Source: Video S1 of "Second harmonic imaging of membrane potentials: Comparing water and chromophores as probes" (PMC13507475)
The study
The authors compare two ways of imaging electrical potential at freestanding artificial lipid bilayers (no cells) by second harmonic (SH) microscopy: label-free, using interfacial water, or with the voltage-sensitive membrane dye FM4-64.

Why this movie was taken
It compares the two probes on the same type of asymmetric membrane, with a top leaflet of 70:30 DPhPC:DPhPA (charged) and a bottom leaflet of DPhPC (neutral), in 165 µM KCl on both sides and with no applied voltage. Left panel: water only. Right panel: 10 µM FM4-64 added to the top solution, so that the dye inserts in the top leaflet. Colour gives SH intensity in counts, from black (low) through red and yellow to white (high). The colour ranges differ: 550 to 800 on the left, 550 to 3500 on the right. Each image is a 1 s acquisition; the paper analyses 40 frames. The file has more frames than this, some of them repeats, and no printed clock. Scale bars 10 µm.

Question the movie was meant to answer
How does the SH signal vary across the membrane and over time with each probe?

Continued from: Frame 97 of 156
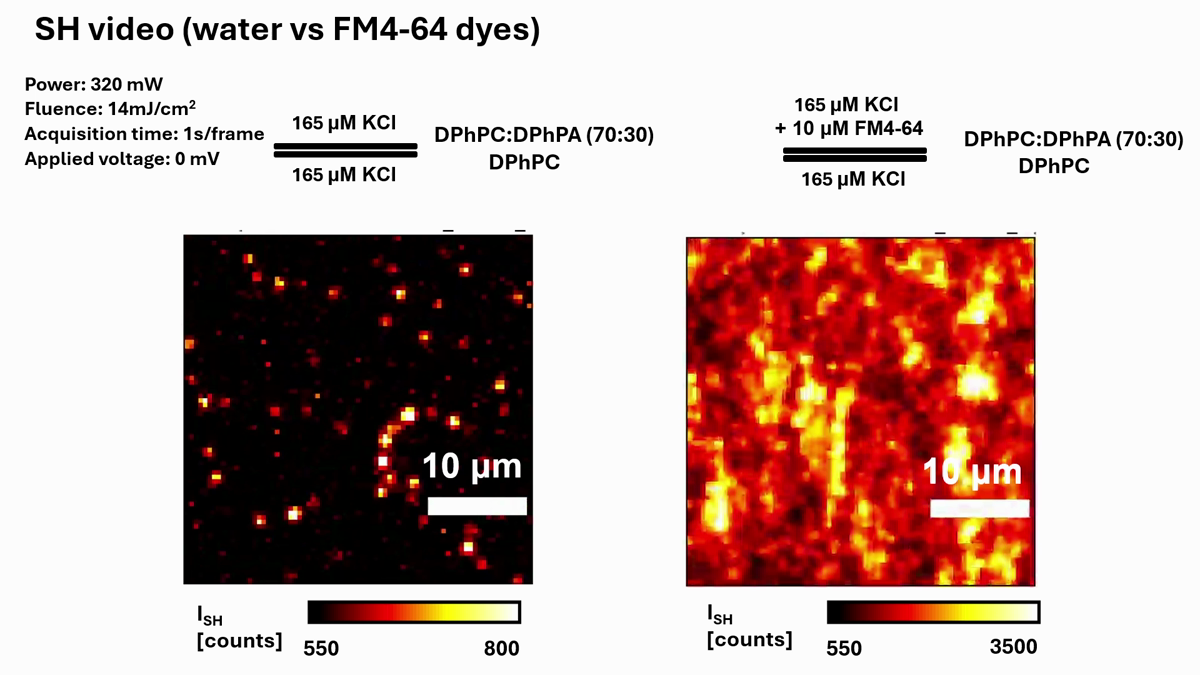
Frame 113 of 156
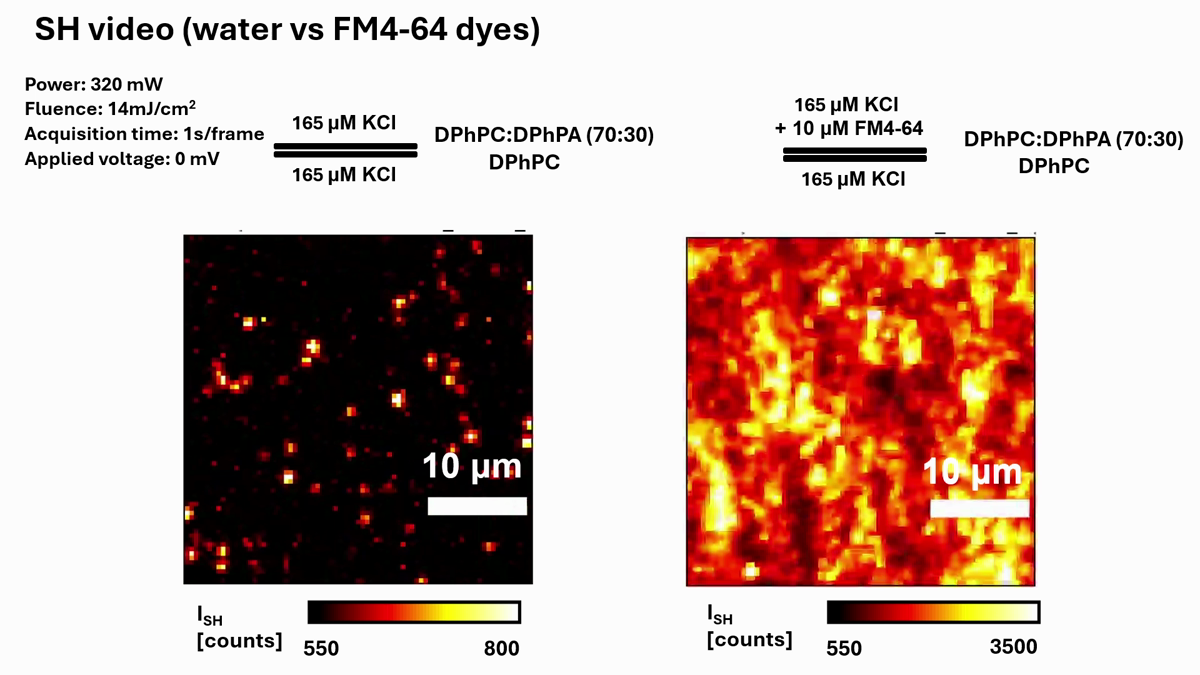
The FM4-64 membrane brightens, dims and brightens again as a whole over about five new acquisitions. Its average first jumps by about 9% in one acquisition, falls back by about 7%, then rises by about 11% in one step to its highest level so far. Dim and bright areas take part together, so a membrane-wide change acts on top of the local fluctuations. Average dye alignment, binding or potential could shift this way, as could membrane position or laser output.

Locally, the central strip breaks into many short streaks and the side patch loses its compact form before the left-of-centre patch returns as a long bright region, while the left-edge site persists throughout. One bright spot about 1.6 µm wide appears in the upper part for a single acquisition, in a place with no lasting patch, so not every flare needs a favoured site.

The water-only membrane drops its 8 µm arc by the next acquisition and then makes only smaller, unrelated groups, including a side cluster and a short hook. With so many spots each time, groups of that size are expected by chance; none approaches the two arcs. A few single-pixel points recur in place and are probably detector artefacts, not lasting water order.

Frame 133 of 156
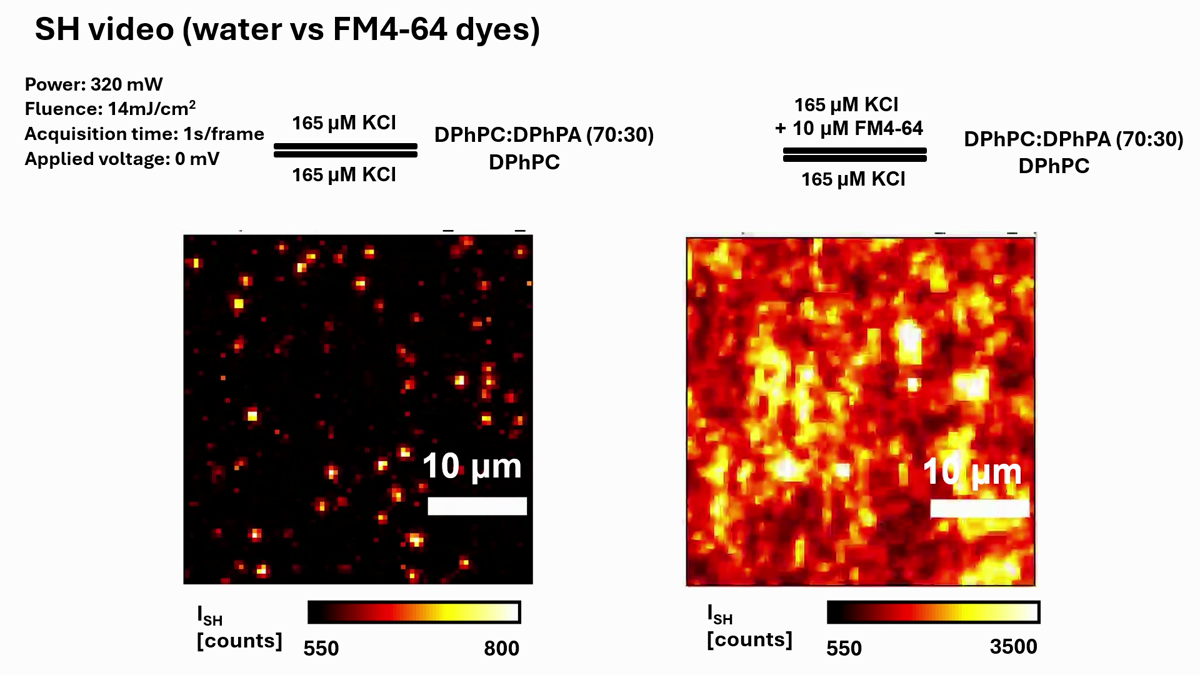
The FM4-64 membrane reaches its brightest state so far, then dims by about 15% and partly recovers, while its favoured sites survive. Over seven new acquisitions, the left-of-centre patch broadens at the peak, extends as a chain toward the lower middle, breaks into fragments during the dimming, then rebuilds. The lower corner stays bright, the side patch returns as a compact spot, and the left-edge strip weakens. Another shared swing makes a membrane-wide influence more plausible, whether on dye alignment, binding or potential, though focus or laser output could do the same. Bleaching alone cannot give a maximum this late.

A site above and right of centre keeps reappearing, then reaches the top of its scale as a spot about 2 µm wide. Its history suggests dye gathering or aligning at an existing favoured site rather than a vesicle arriving by chance, although a bright place also needs a smaller upward fluctuation to reach that limit. Other brief flares came in normally dim areas and may have had a different origin.

The water-only membrane still replaces its scattered bright sites, with neither lasting patches nor new arcs.

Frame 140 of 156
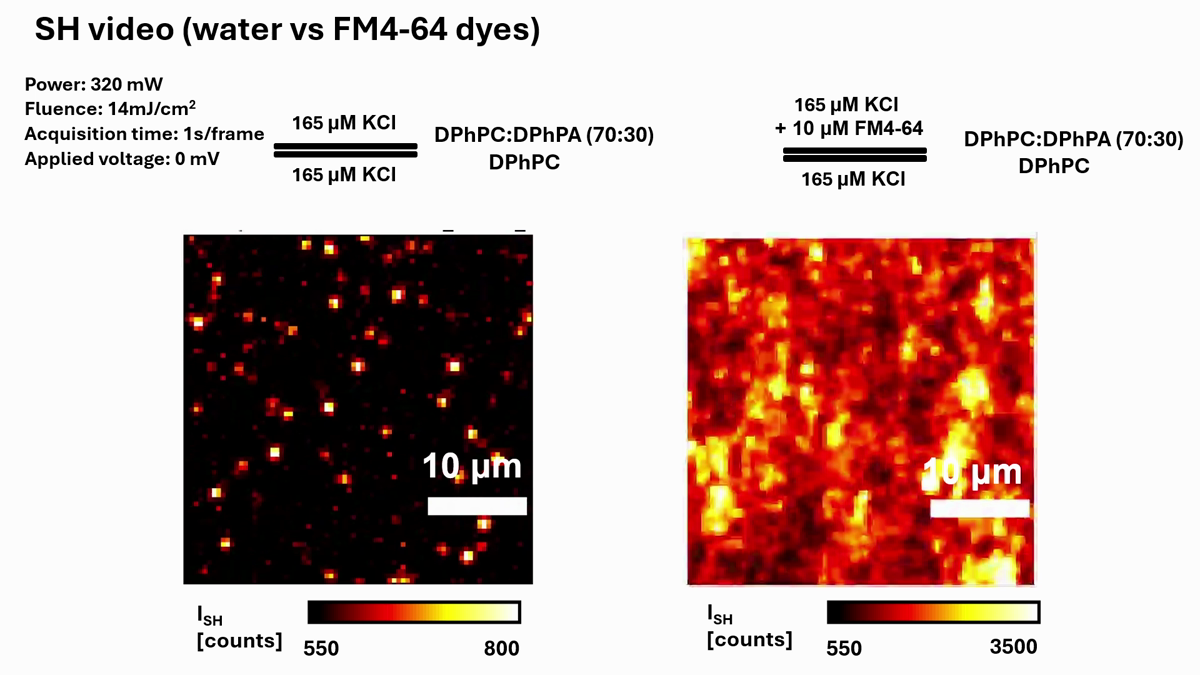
The FM4-64 membrane dims as a whole and loses its strongest local concentrations, but keeps the sites beneath them. Its average falls by about 10% in one acquisition and barely recovers in the next. The spot about 2 µm wide above and right of centre falls back to a modest patch at the same place. This fits the earlier idea of dye briefly gathering or aligning at a favoured site; in a fluid leaflet, a free excess that small should spread within a second. A vesicle touching the membrane there, or a chance bright fluctuation, is still possible.

The left-of-centre patch narrows into a long strip and then fragments, while the lower left-edge site strengthens and widens. Along the opposite side, the compact patch, the streak below it and the lower corner all persist, with a narrow site brightening above them. The unequal changes show local fluctuation on top of the membrane-wide drop, and curvature or uneven illumination could set the site positions.

The water-only membrane again replaces its bright sites: a short row near its lower edge disappears by the next acquisition.

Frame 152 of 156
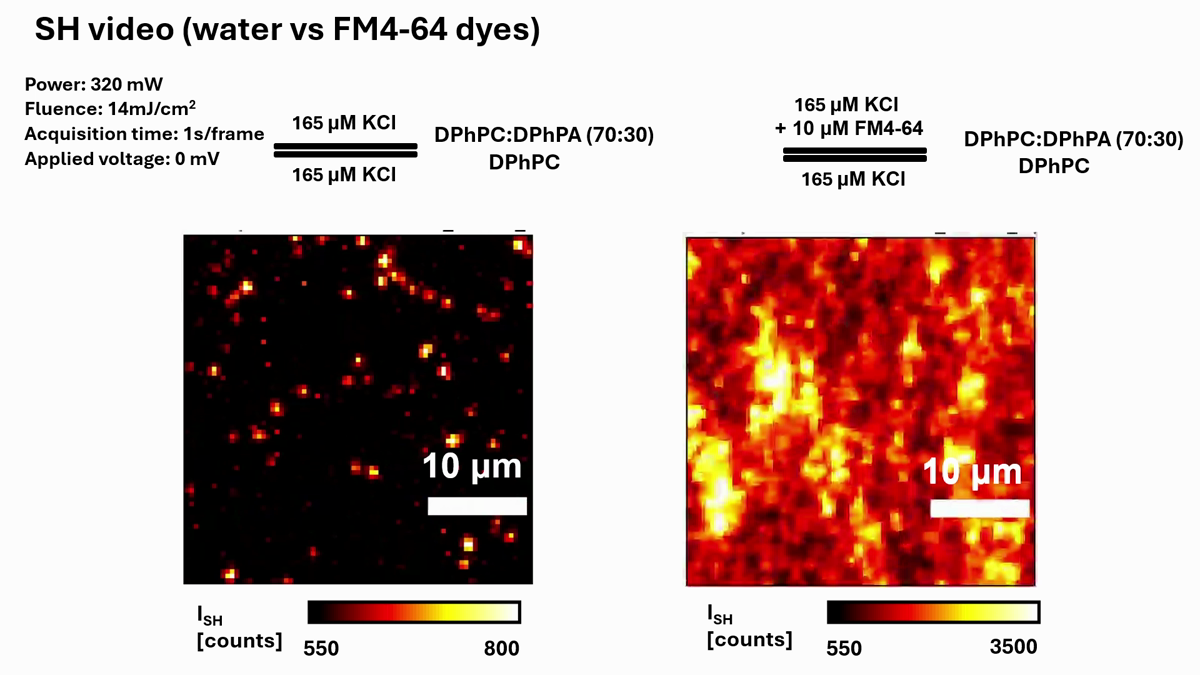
The FM4-64 membrane shifts its strongest signal from one side toward the other in about two new acquisitions. The fragmented left-of-centre site rebuilds into a broad patch near the top of its scale and the lower left-edge site strengthens, while the opposite compact patch and lower corner weaken. Dye may be exchanging or realigning at these favoured sites, but slight membrane tilt or a beam shift could also cause such an opposed change. A spot 1 to 2 µm wide flares above the side patch and is gone in the next new pattern. The dye pattern then appears as repeated images, so its final stillness says nothing about stability.

The water-only membrane replaces its sites over about four acquisitions. One compact spot, nearly 2 µm wide, is absent from the following ones. A chain several micrometres long then forms near the upper edge, possibly ordered water along a transient structure, though chance grouping remains plausible.

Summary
Both membranes are asymmetric fluid bilayers without cells or an applied voltage. Anionic DPhPA in the upper leaflet should orient nearby water more strongly than the neutral lower leaflet does. FM4-64 in the upper leaflet adds aligned chromophores, whose signal depends on density and orientation as well as field.

The file holds about 50 distinct water acquisitions and 48 dye ones, each shown for roughly three frames, so it covers nearly 50 s and frame number divided by three gives the approximate second. The water-only membrane replaced its small bright sites from one acquisition to the next throughout, with two linked arcs around frames 89 and 97 (roughly 29 and 31 s) but no lasting trend. The FM4-64 membrane kept one spatial pattern, fixed in place to within about 0.3 µm, while its patches changed shape and strength every second. Its average signal also drifted: it fell by about 19% between frames 21 and 44 (7 to 14 s), recovered mostly by frame 63 (21 s), rose to a maximum near frame 116 (38 s), dipped around frames 121 to 126 (40 to 42 s), and dropped again near frame 136 (45 s). It ended slightly above its starting level, so there was no evident net dye loss.

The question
The movie answers partly. Frames 1, 36, 82, 113 and 152 show the qualitative contrast clearly: above-floor water signal is sparse, mostly about 0.75 µm wide and gone by the next acquisition, whereas FM4-64 signal is stronger, nearly continuous and patchy over several micrometres. The dye pattern averaged over the first half matches that of the second (correlation 0.94). About half of the dye's spatial variation belongs to this fixed map; departures from it keep only weak memory after one second and none after about four.

The movie does not show what causes either pattern. About 30 strong water spots per acquisition vary in number no more than independent events would, and they do not favour previous positions. They could be detection noise or ordered-water domains shorter than the exposure; in a related membrane with divalent ions such domains lasted under 500 ms and measured about 1.5 µm (PMC9814626). The water scale hides everything below 550 counts. Dye density, alignment, potential, focus and uneven illumination remain mixed. The probes were also used on separate membranes, so site-by-site comparison is impossible, and without a voltage step neither signal is calibrated as potential.

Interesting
1. FM4-64 sites outlast the time free dye should need to spread across them (frames 1, 82, 152). Free lipid dye in freestanding DPhPC diffuses at about 11 µm² per second (PMC12750401), or several micrometres each second, yet the map hardly moves in 48 s. Dye may exchange through places with favourable charge or curvature, but a pattern this fixed is also what uneven illumination would give. Recurrence: high confidence; membrane origin: low. Test: shift the membrane under a fixed beam, normalise to a uniform SH reference, and measure dye recovery after bleaching.

2. FM4-64 signal rose and fell across bright and dim areas together (frames 21 to 63 and 97 to 140). Average alignment, binding or potential may have shifted, or focus or laser power. High confidence in the shared change, low in its cause. Test: record laser power, focus, capacitance and two-photon fluorescence simultaneously; fluorescence follows dye amount more directly.

3. Water sites twice joined into arcs (frames 89 and 97) covering nearly twice the linked area of any other acquisition; the chain at frame 152 is within the ordinary range. The arcs may be water ordered along transient domain edges, or lipid particles moving during the exposure. Moderate confidence that they are not chance, low in their cause. Test: use shorter exposures, dark frames and symmetric DPhPC membranes.

